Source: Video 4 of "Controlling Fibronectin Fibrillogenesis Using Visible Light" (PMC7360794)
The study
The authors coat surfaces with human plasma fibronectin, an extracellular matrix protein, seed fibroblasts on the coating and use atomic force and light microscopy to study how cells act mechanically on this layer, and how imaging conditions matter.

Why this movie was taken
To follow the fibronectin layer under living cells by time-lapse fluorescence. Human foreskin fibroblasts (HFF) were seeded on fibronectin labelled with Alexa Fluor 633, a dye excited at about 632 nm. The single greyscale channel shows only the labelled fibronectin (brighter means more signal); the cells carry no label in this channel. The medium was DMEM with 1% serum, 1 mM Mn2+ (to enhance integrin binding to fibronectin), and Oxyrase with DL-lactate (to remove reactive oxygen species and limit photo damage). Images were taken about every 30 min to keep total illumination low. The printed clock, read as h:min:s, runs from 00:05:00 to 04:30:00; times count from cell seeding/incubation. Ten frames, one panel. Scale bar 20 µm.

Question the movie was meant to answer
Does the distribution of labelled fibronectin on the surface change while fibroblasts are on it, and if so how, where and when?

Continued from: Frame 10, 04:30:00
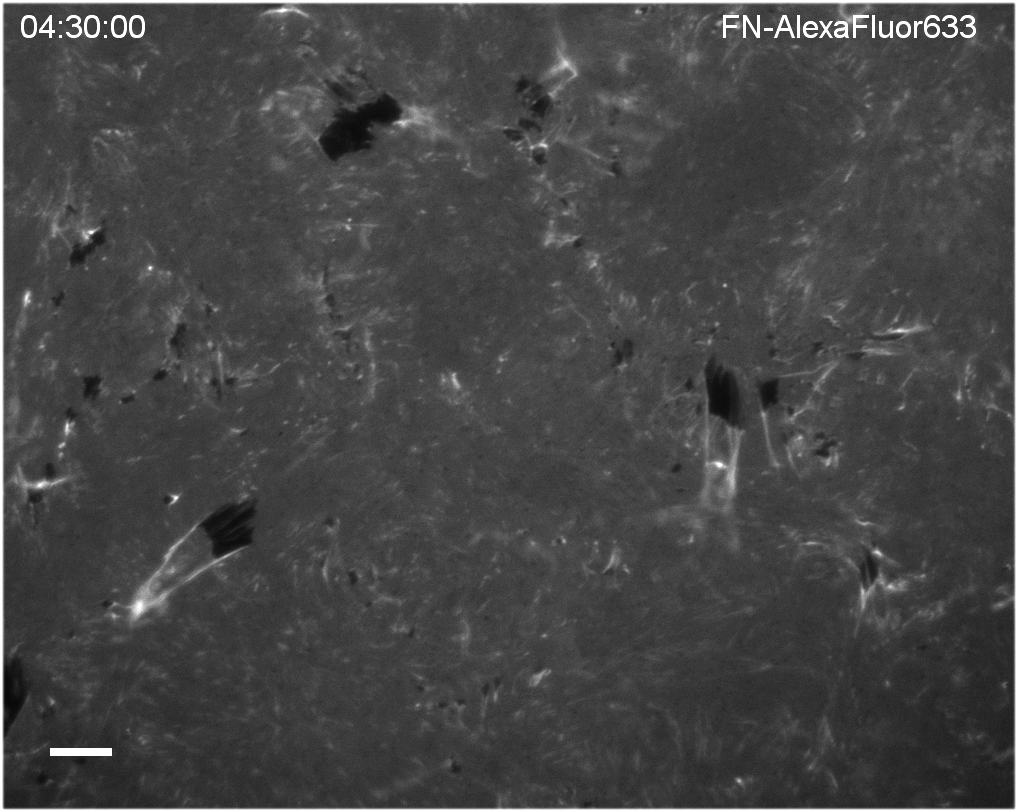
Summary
Fibroblasts grip adsorbed fibronectin through integrins linked to contractile actin. Where their pull exceeds the layer's attachment, fibronectin probably peels off and is drawn into fibrils. At 5 min the layer was nearly even. By 30 min, short streaks marked probable cell borders. By 60 min, several sites showed a hole paired with aligned fibrils up to about 30 µm long. Clearing was fastest over the next half hour, when cleared area rose from roughly 240 to 580 µm²; it reached about 1200 µm² by 270 min, still under 2% of the field. The fastest-clearing site grew from a slit of about 9 µm at 60 min to two holes together spanning nearly 30 µm at 90 min; the bridge between them thinned by 210 min and was gone by 240 min.

From 90 min, freed fibrils bent, straightened, bundled or disappeared from view, probably as traction shifted between adhesions, while small holes multiplied along borders. By 270 min, strands at the looped site had converged on a bright node, and fine streaks covered about twice the area they had at 60 min. Most large holes stayed open, but the one at the paired-pull site shrank at 90 min, reopened by 150 min and was partly crossed by fibronectin strips at 240–270 min. Most of the layer stayed attached.

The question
Yes: labelled fibronectin is redistributed locally, from an even layer into holes with neighbouring streaks, fibrils and clumps. Streaks appear by 30 min; paired holes and fibrils are clear at 60 min; later frames show enlargement (especially 90, 210 and 240 min), new holes and fibril rearrangement. Changes concentrate along arcs that are probably cell borders; in other work, dark zones in adsorbed fibronectin mostly coincided with focal adhesion plaques [PMC3090403].

The movie clearly answers whether and when, but only partly where and how. Cells are unlabelled, so borders and traction are inferred. Aligned fibrils beside holes favour pulling over proteolysis alone, but 30 min intervals and focus shifts leave release, uptake and degradation of freed material unresolved. No cell-free or contraction-inhibited control is shown here. In the paper's Movie 2, a different fibroblast type imaged every minute spreads and enlarges its vinculin adhesions while its fibronectin layer forms no holes or fibrils up to 59 min, so adhesion and spreading alone are not enough; its authors attribute this to the fluorescence imaging.

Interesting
1. Several large holes have comb-like edges or striped interiors parallel to their fibrils (150–270 min). Fibronectin may tear in strips beneath separate adhesions or actin bundles. The alignment is clear, the cause a moderate-confidence guess. Because frequent illumination can suppress the process, fixing cells at closely spaced times and staining paxillin and actin would test it better than minute-by-minute imaging.

2. Fibrils keep moving while their holes barely grow, as at the looped site (210–270 min), and one hole is partly covered again. Cells may shift from peeling the sheet to remodelling freed fibronectin, which recoils when pull eases, or the remaining edge may adhere more strongly. I am confident of the uncoupling, not its cause. Sparse traction measurements, blebbistatin washout and coatings of graded adhesion strength could separate these.

3. At 60 min, fibrils leave neighbouring holes in opposite directions, and the ring later shows pull on both flanks. Adjacent cells may share and compete for one patch, making borders preferred stripping sites. Confidence is low to moderate without cell outlines. Sparsely imaged membrane labels, and comparing isolated with touching cells, would test this.

